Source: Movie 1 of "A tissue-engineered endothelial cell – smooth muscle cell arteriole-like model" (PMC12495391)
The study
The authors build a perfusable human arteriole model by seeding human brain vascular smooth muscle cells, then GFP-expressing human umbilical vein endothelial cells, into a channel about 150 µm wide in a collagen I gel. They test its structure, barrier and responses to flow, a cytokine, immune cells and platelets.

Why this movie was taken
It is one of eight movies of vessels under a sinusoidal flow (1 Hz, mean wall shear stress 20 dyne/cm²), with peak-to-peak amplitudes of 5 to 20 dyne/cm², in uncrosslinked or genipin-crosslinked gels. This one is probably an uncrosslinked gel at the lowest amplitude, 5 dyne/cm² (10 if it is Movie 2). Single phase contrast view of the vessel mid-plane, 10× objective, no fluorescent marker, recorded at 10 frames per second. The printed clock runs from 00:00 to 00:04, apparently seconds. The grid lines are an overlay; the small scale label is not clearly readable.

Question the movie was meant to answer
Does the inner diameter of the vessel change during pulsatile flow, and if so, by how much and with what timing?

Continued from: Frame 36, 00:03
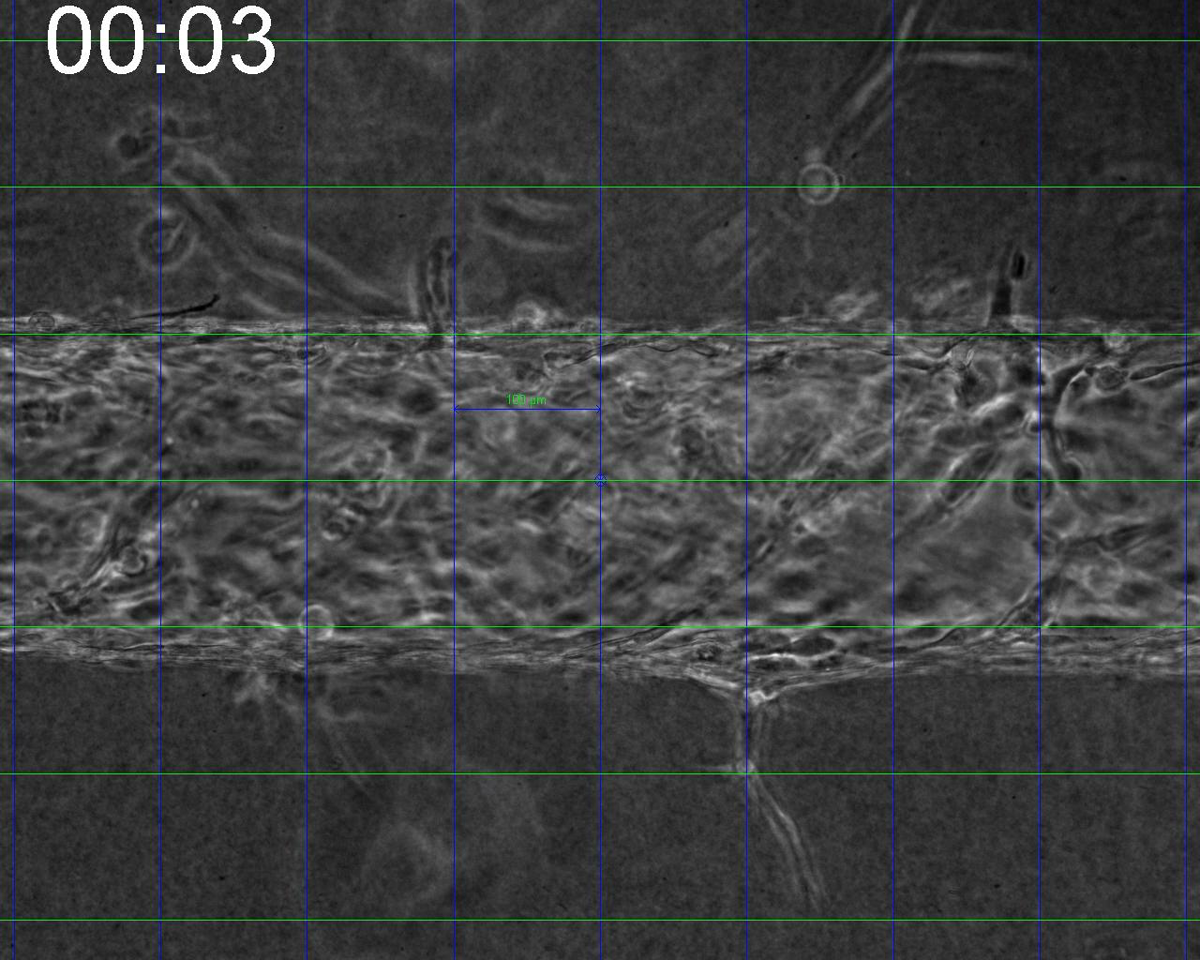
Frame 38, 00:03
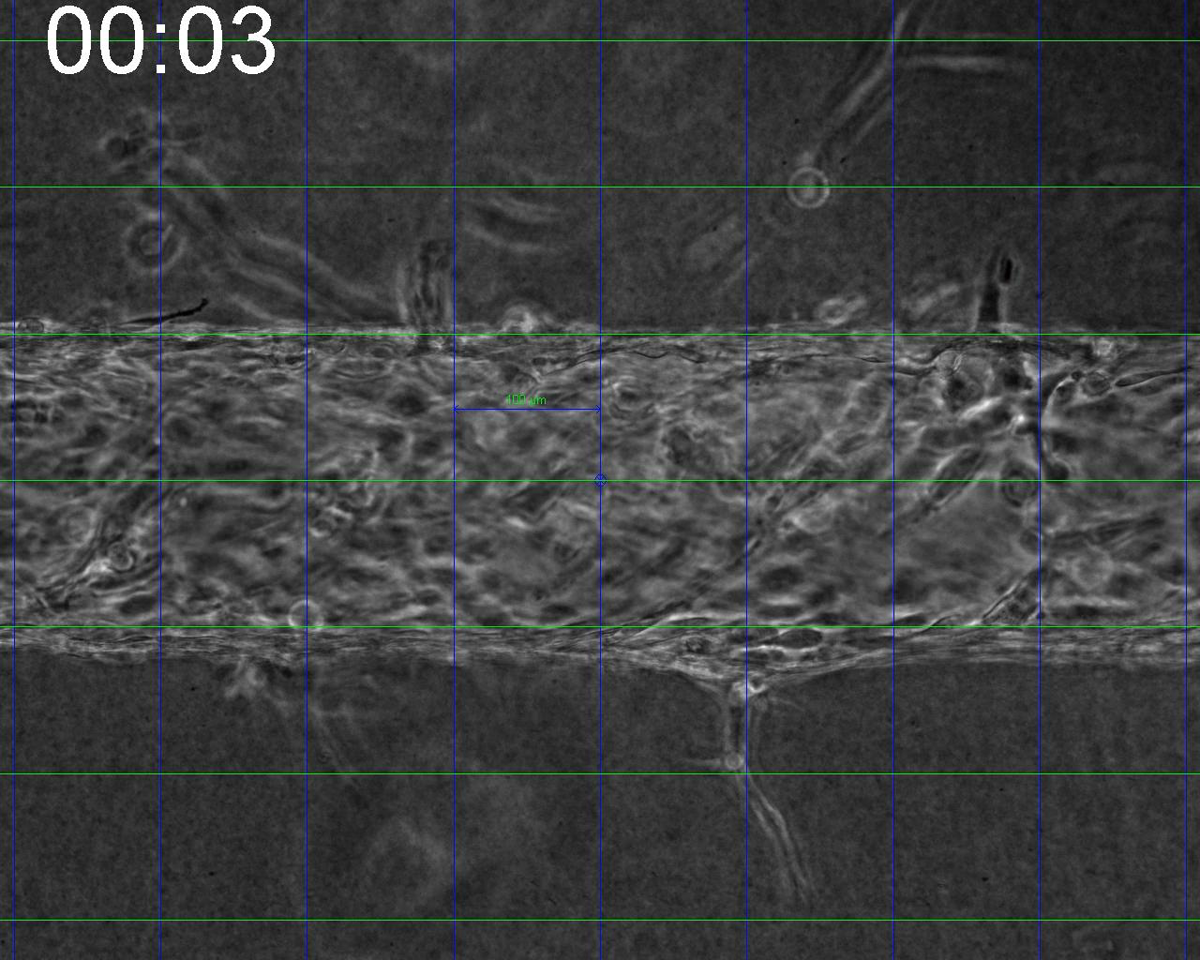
The vessel continues its fourth recoil as pressure presumably falls and the stretched wall and collagen return stored elastic energy. On the assumed scale, outer width drops by roughly 10 µm (about 4%), mostly through the lower wall, while wall cells and processes slide back 7-8 µm along the axis in two fairly even steps. The fall now totals about 23 µm, nearly all of the fourth rise, so muscle tone and gel creep still show no clear drift. The trough is not yet visible.

The cell sheet closes in a graded way. The rounded cell near the midline moves only about 1 µm sideways, the round luminal cell nearer the lower wall moves inward about 4 µm, and the outer edge below moves further, 5–7 µm. Cells bonded around one shrinking tube should do this, sharing the circumferential strain rather than slipping. It also means that cells off the mid-plane understate the inner-diameter change.

The tent base again moves inward slightly less than the neighbouring wall, consistent with local restraint.

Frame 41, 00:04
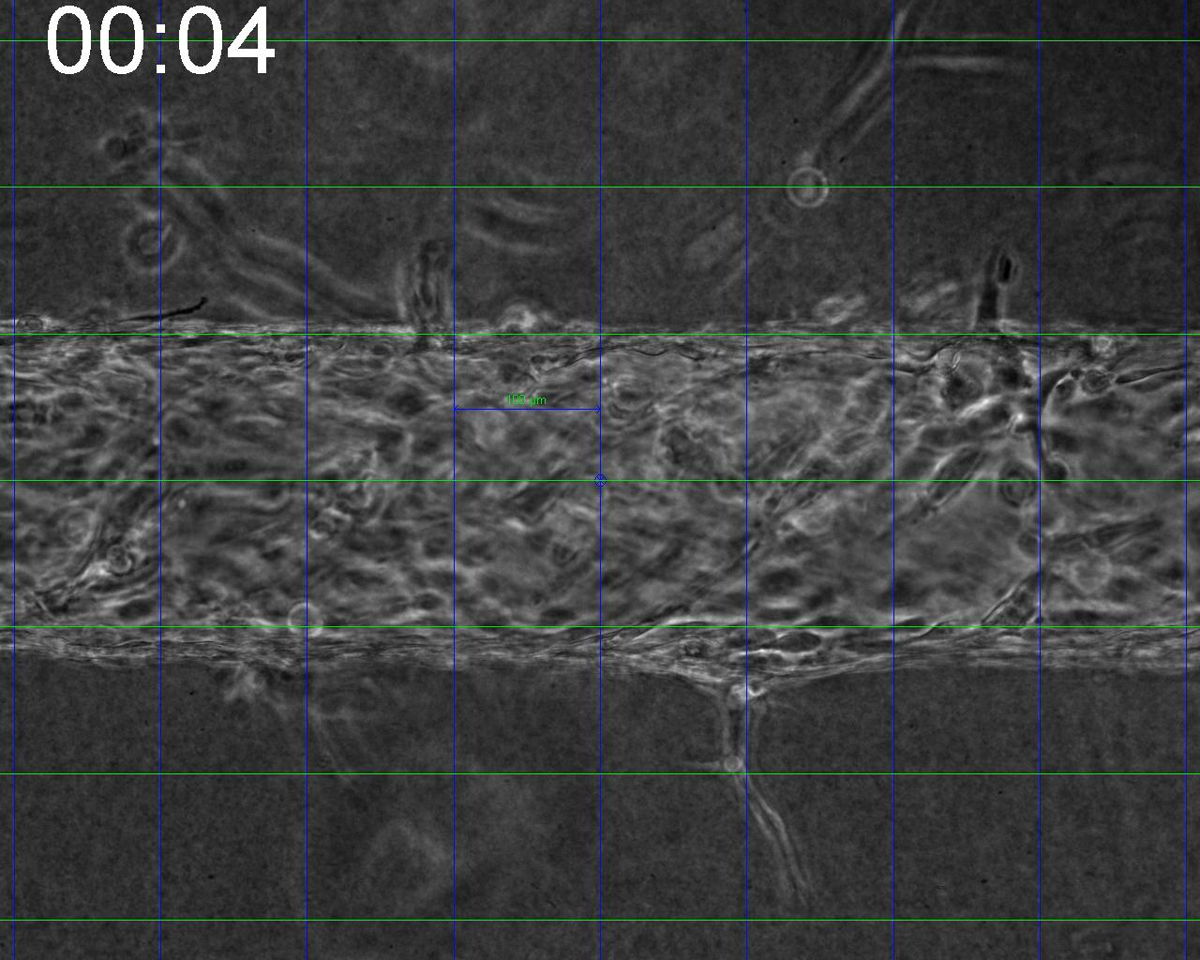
The vessel passes its fourth trough and begins a fifth stretch, presumably as pressure turns upward. The walls close by about 2 µm, hold nearly still, then part by roughly 7 µm in the last 0.1 s. On the assumed scale, outer width ends about 5 µm (2%) above where this interval began, mostly through the lower wall. The tent flattens again as the neighbouring wall outruns its base, which fits a passive local restraint.

Wall cells and the round body slide back about 3 µm, half of it while the width is already steady, then recover about 2 µm. The vessel is therefore wider at almost the same axial position. Axial motion seems to lag radial motion by a fraction of a frame here, as it did at the peaks. A larger, slower gel mass or viscous drag in the collagen could explain this.

Four troughs about a second apart, without clear drift, still favour passive stretch over changing muscle tone.

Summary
The vessel behaves as a soft elastic tube. Endothelium, probable smooth muscle layers and collagen gel deform together when pulsed flow loads them and recover when the load falls. The first frame (00:00) catches the vessel already partly distended. It widens, peaks, recoils to a trough just before 00:01, and repeats this about once a second to the end at 00:10, ten pulses in all. Nearby gel moves outward with the wall, less so farther away, and the vessel and gel also slide along the axis with each pulse.

Frames at the same phase of successive pulses are almost superimposable in wall position, processes and cell arrangement. Peak and trough width shift by only about 1 µm over ten seconds, near the reading limit, so neither muscle tone nor gel creep clearly changes the vessel. Passive stretch and recoil explain this best. Arterioles given a pressure step also first distend passively, before muscle contracts (PMC8339585). Steady muscle tone could still set the stiffness, which this movie cannot test. The wall stays continuous, with no visible cell detachment.

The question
Largely answered for the outer wall. Taking the scale label as 100 µm, the outer width varies by about 25 µm around 240 µm, or roughly 10% from trough to peak. The inner edge is too blurred for a firm value, but cell features near it move apart by about 22 µm, so the lumen probably changes by a similar amount.

The period is 1.0 s, matching the drive. Widening takes about 0.4 s and recoil about 0.6 s. Without a pressure or flow trace, lag behind the pump is unknown.

The study's other movies give context. What looks like the same vessel changes by about 16, 32 and 40 µm in three of them, so this movie is second in size and probably the 10 dyne/cm² case. In two movies of a different vessel, apparently genipin-crosslinked, the change is under 1 µm. Crosslinking therefore seems to remove nearly all the distension.

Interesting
1. Wall and gel slide about 17 µm along the axis each pulse, with little measurable lengthening, and turn about 0.05 s after the width does. In the apparently crosslinked vessel the slide is only about 1 µm, so it depends on gel softness and is not microscope or stage movement. Longitudinal wall motion also occurs in living carotid arteries, about as large as the radial expansion (PMC4962076). Whether flow drag or pressure on the whole gel drives it here is unknown; beads at several depths and along the channel would help separate these.

2. The tented process on the lower wall flattens during filling and sharpens during recoil: its base moves only about 70% as far as the wall beside it. It may anchor the wall locally. I am moderately confident of the restraint but not of the cell type. GFP and smooth muscle markers would identify it; laser cutting would test tension, and blebbistatin any active pulling.

3. Widening is steeper than recoil in all ten pulses, faster than a pure sinusoid allows. Skipped frames are unlikely, because each cycle has its ten frames and the distortion grows with pulse size across the movies. A steep pressure upstroke at larger amplitude or non-linear, viscoelastic collagen could cause it. Faster imaging with simultaneous pressure, with and without muscle relaxants, would decide.

